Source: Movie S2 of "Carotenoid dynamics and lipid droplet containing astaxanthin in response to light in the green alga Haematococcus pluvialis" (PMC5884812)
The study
The authors film living cyst cells of the unicellular green alga Haematococcus pluvialis (strain K-0084) and ask where their pigments, including the red ketocarotenoid astaxanthin, are located in the cell under different light conditions. The cells used are "green-red cysts": non-motile cells without flagella that have one large chloroplast and have accumulated some astaxanthin.

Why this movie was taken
It is the dark part of a pair of time-lapses. The cell had been exposed to intense light from the microscope halogen lamp; irradiation stopped at time 0 and the cell was then kept under dark conditions. It is a single-panel, label-free colour transmitted-light view through a 100x objective on an inverted microscope. No dye is used: red is the colour of astaxanthin, green that of chlorophyll in the chloroplast. The printed clock runs from 00:00 to 25:00 (min:s); 51 frames suggest about 30 s per frame, though the paper does not state this interval. No scale bar is shown.

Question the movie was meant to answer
Does the distribution of the red pigment in the cell change after intense light is turned off, and if so, where and how fast?

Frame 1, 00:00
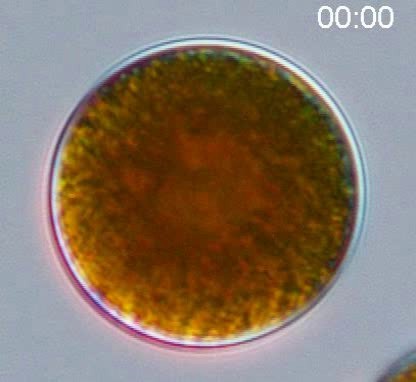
This Haematococcus cyst is a single resting cell that has lost its flagella and sealed itself inside a close-fitting wall. One large chloroplast holds its chlorophyll, while astaxanthin, as known from other work, dissolves in lipid droplets in the cytoplasm outside the chloroplast. In cells that have stored only some astaxanthin, these droplets lie around a central nucleus, with the chloroplast toward the periphery (PMC3543331). Under intense light they spread toward the cell surface, probably through cytoplasmic channels, and there the pigment can absorb blue-green light before it reaches the photosystems and so act as a sunscreen. The experiment asks whether the cell withdraws this screen once the light goes off, and how quickly.

At time 0 the cell appears to be in its light-exposed, dispersed state. Astaxanthin colours a broad central region with no sharp border, and its tint reaches well into the outer cytoplasm, mixing with chlorophyll in a fine, roughly radial mottle. Chlorophyll stands out more clearly only in patches near the wall. The mottle probably reflects pigment-filled channels between chloroplast lobes, though single droplets are not resolved. Absorption is strongest in a broad zone about halfway out from the centre. Inside it lies a smoother, slightly paler area about a third of the cell radius wide, although the light path is longest there, so it probably marks the nuclear region. Because transmitted light sums pigment through the cell's depth, astaxanthin above and below the nucleus cannot be separated from pigment around it.

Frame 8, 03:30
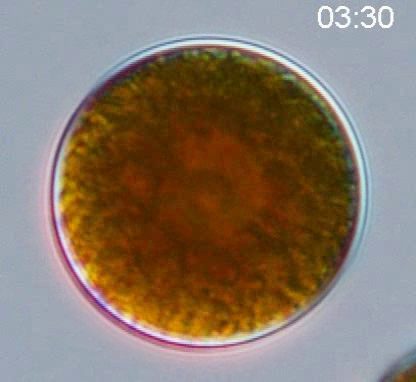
The cell has barely begun to withdraw its sunscreen, if at all: three and a half minutes into darkness, astaxanthin still fills the broad centre and tints the outer cytoplasm, and no continuous chlorophyll-rich rim has opened beneath the wall. The central pigmented area looks slightly more distinct from the mottle around it, and short radial streaks are a little easier to follow near the edge. Both differences are close to the variation between successive frames, so they are at most a hint of inward movement.

The fine mottle changes its pattern while the cell outline and larger pigmented areas hold their places. This could reflect local jostling of droplets and chloroplast lobes, though slight focus shifts would look similar. The unchanged layout argues against a rapid collapse of the screen when the light stops. If droplets do return through the narrow channels, probably by cytoskeleton-based transport, net retrieval must be slow or delayed.

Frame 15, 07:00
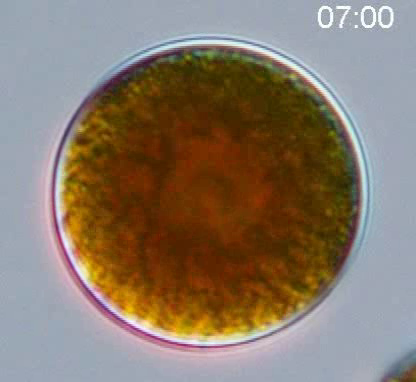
The cell now seems to be slowly withdrawing its screen. Chlorophyll shows a little more clearly beneath the wall, especially along the flank where the outer cytoplasm was brownish at 03:30, while astaxanthin's tint persists more strongly farther in. The shift builds gradually and holds through several successive time points, so it is better supported than the earlier hint. It is still partial: the rim is patchy, and pigment continues to mix with the radial mottle.

New chlorophyll is an unlikely cause within minutes in darkness. Astaxanthin droplets are more probably leaving the channels between chloroplast lobes and exposing chlorophyll already there, though lobes shifting outward could contribute. The central pigmented region does not visibly contract, so clearing seems to begin at the periphery. A small astaxanthin-rich patch at the central region's margin sharpens around 06:00 and then softens; it cannot be traced to arriving droplets.

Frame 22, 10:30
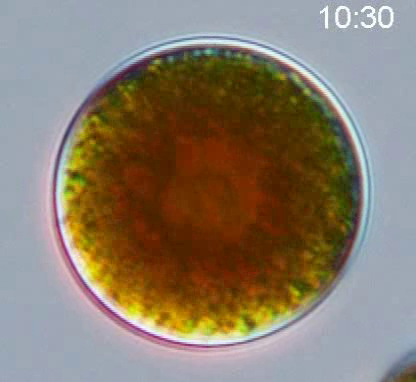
The cyst is now clearly withdrawing its sunscreen from the cell edge. Astaxanthin's tint thins in the outermost cytoplasm, and chlorophyll shows through in a widening though still broken rim, now on several sides of the cell. The clearing is gradual: chlorophyll-rich patches beneath the wall stand out from about 09:00 and persist through 10:30, which strengthens the trend seen at 07:00.

Astaxanthin remains strong farther in, and the zone around the smooth central area, probably the nuclear region, looks denser and more even. Breakdown of the pigment would be expected to fade the centre too, so relocation fits better, although no single droplet can be followed inward. Cytoskeletal motors in other cells can carry cargo at about a micrometre per second, fast enough to cross a cell this size within a minute. The slower net clearing therefore probably reflects intermittent transport or crowding in narrow channels between chloroplast lobes.

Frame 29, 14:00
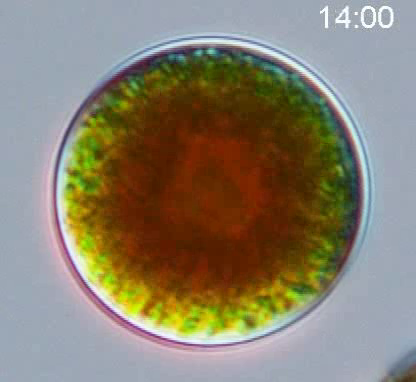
The cyst's withdrawal has moved from thinning the edge to gathering the screen inward. Astaxanthin now forms a more compact, denser mass around the probable nuclear region, and its outer margin has drawn back on most sides. Chlorophyll shows beneath the wall in a nearly continuous rim of distinct patches. The rim broadens most clearly from about 12:00, and cleared patches generally stay clear.

The cell outline and wall hold their size, so the cyst is not shrinking. Astaxanthin falls at the edge as the middle deepens, which further favours relocation over breakdown. Blurred radial tongues of pigment still cross the boundary, as expected if droplets drain between chloroplast lobes, though outward-spreading lobes could add to the rim. The smooth central area also darkens and loses contrast, probably because droplets are collecting above and below the nucleus as well as around it. An uncovered chloroplast should capture more blue-green light when dim light returns.

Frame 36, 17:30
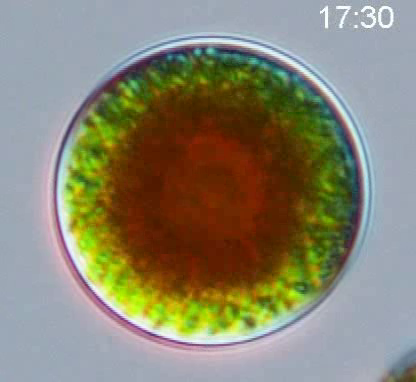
The cyst has now cleared astaxanthin from most of its outer cytoplasm and is packing it into a rounder, more compact mass around the probable nucleus. The mass draws in gradually on all sides, without a sudden jump, and the chlorophyll-rich rim becomes a nearly unbroken band about a quarter to a third of the cell radius wide.

Several chlorophyll patches beneath the wall keep their places while the pigment edge retreats past their inner ends. This weakens the idea that lobes spreading outward create the rim, and favours droplets leaving a chloroplast that stays largely in place. Radial chlorophyll streaks stand out on the flanks, probably lobes whose intervening channels have emptied. A brownish fringe shows that drainage is incomplete.

The central area turns redder, consistent with droplets accumulating over and under the nucleus, yet it remains a distinct paler patch inside the denser zone around it. Astaxanthin has therefore probably not filled the nuclear region itself. If the cell's radius is about 15 µm, the edge retreats about 0.2 µm per minute, slower than between 07:00 and 14:00, which suggests crowding at the core, intermittent transport or fewer droplets left to move.

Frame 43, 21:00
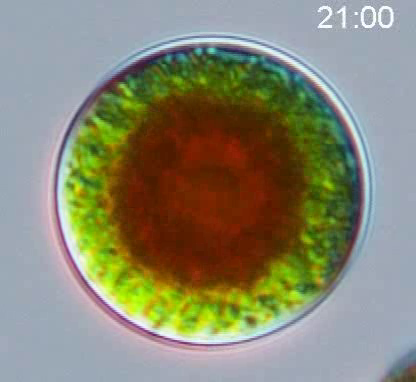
The cyst is still withdrawing its astaxanthin, but more slowly, while the margin of the mass becomes smoother and sharper. The brownish fringe thins round most of the cell as chlorophyll shows closer to the core. This suggests that late droplets are leaving the inner ends of the channels and joining the mass. The edge retreats by about three hundredths of the cell radius, roughly two thirds of its retreat over the previous interval, so retrieval is slowing and may be nearing its limit.

The slowdown could come from fewer droplets left to move, crowding around the nucleus, or the inner face of the chloroplast setting the boundary; the movie cannot separate these. Small orange-brown specks persist among the chlorophyll patches, and many keep their places since 17:30, probably pigment held in channels or out of the focal plane. The core stays dense and turns redder in patches, again arguing against pigment breakdown.

A dark arc inside the paler central area is now at its clearest. A fainter arc has marked the same part of the cell since the first minutes, so it is probably a standing structure, perhaps part of the nuclear border or pigment lying along it. Overlying astaxanthin prevents a firm identification.

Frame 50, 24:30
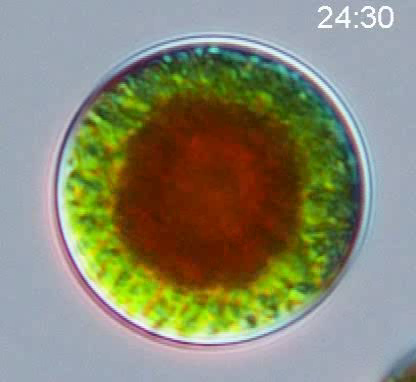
The cyst is in a late, slow phase of withdrawing its sunscreen. The astaxanthin mass draws in by only about two hundredths of the cell radius, roughly half its retreat over the previous interval, and now spans about 60% of the cell's radius. Its edge is still creeping inward, so retrieval has slowed without clearly stopping. Chlorophyll patches beneath the wall largely keep their places, again favouring drainage from a stationary chloroplast. A thin orange fringe marks the edge of the mass. Many of the small orange specks seen at 21:00 remain where they were, some as short radial bars between chlorophyll patches, which suggests pigment held in channels that have not drained.

The dark arc in the central area fades from its peak at 21:00 to about the strength it had earlier, without disappearing. A gap in the pigment would look paler, not darker, so the arc needs extra absorption or scattering there. Droplets shifting over a standing structure such as the nuclear border, or a slight change of focus, could make it strengthen and fade. The paler central area itself stays distinct.

Overall, the screen retracts over tens of minutes after the light stops, while the core stays densely pigmented. That pace fits moving existing astaxanthin rather than destroying it, and probably leaves it available for redeployment.

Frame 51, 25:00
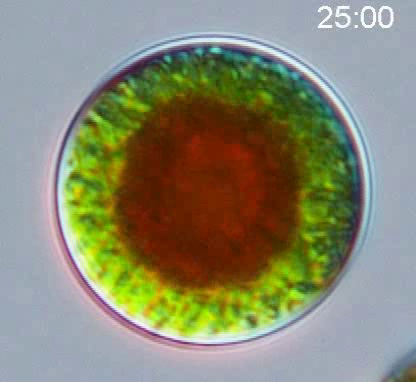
The cyst shows no clear further withdrawal over these last 30 seconds. The astaxanthin mass keeps its outline and still spans about 60% of the cell's radius, and the chlorophyll patches beneath the wall stay in place. The core's mottling changes a little, but no more than between other successive frames. Half a minute is too short to tell a finished retrieval from the slow creep seen before.

The movie therefore ends with the screen largely gathered around the probable nucleus but not fully cleared, since an orange fringe and specks remain between chloroplast lobes. Intense light seems to be needed to keep droplets dispersed; without it, they probably return along the channels by a transport process this movie cannot identify. Redeployment is not shown here, so whether this cell could spread the same pigment again remains an inference.

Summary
This Haematococcus cyst uses astaxanthin as a movable sunscreen. From other work, the pigment sits in cytoplasmic lipid droplets outside the chloroplast; spread outward in intense light, it can shield chlorophyll from blue-green light. At 00:00 astaxanthin is dispersed almost to the wall. The cell does not measurably clear its edge until about 05:00, and by 07:00 chlorophyll shows slightly better there. Clearing becomes definite by 10:30, and at 14:00 a patchy chlorophyll rim surrounds a denser pigmented core. The core becomes compact by 17:30 and sharply bounded by 21:00, then creeps inward to about 60% of the cell radius by 25:00.

Cell size stays constant and the core deepens as the edge clears, so the pigment is more likely relocated than destroyed. This is not a full balance: the cell's mean absorbance of green light falls by about a quarter. The companion light movie shows an early rise of about an eighth as pigment spreads, as expected if tightly packed droplets shade each other. Chlorophyll patches largely hold their places late on, which suggests that droplets drain between chloroplast lobes. Individual droplets and their transport machinery remain unseen, and some pigment probably stays in the channels.

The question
Yes: after intense light stops, astaxanthin leaves the peripheral cytoplasm and gathers around the probable nuclear region. The movie answers where and how fast clearly for this one cell. Comparing 00:00 with 14:00 and 21:00 shows the redistribution; 07:00 shows its slow start, and 21:00 to 25:00 its slowing. About nine tenths of the edge's retreat is complete by 20 minutes, although 25:00 does not establish an endpoint.

The cause is only partly answered. No continuously lit control appears here, so darkness as the trigger rests on timing. The companion light movie supports the link from the other side: in a differently placed cyst, probably another cell, pigment packed at the centre starts spreading within about a minute of the clock and reaches a nearly steady tint beneath the wall by about 7 to 8 minutes. Both directions therefore occur, but not shown in one cell. Summed pigment through the cell's depth prevents a three-dimensional account.

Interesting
1. The cyst responds after a delay of about five minutes, retreats fastest between about 07:00 and 13:00, then slows. Spreading in the light movie shows little such delay, so retrieval may need an additional step, such as the decay of a light signal; crowding or droplet depletion could cause the later slowdown. I am confident of both phases in this cell, but early loss from thick pigment may be hard to see and the comparison rests on one cell each. Measuring radial absorbance in many cells, with cytoskeletal inhibitors, would test timing and mechanism.

2. The core develops a smooth, sharp margin and stays well short of complete compaction at the end. A paler central area, often containing a dark arc at the same place, stays visible from start to finish, probably the nuclear region with droplets packed around it. The chloroplast's inner face or droplet packing may set the outer limit. The margin is clear; its cause and the arc's identity are guesses. Three-dimensional chlorophyll, lipid and nuclear imaging, followed for longer in cells with different astaxanthin contents, could distinguish them.

3. Small orange-brown specks persist among chlorophyll patches, and about two thirds of the larger ones seen at 21:00 are still in the same places at 25:00. They may be trapped droplets, or carotenoid in a separate, less mobile pool. I am fairly sure that many individual specks stay put, but not what they contain. Raman mapping with lipid-droplet tracking could identify their pigment and mobility.

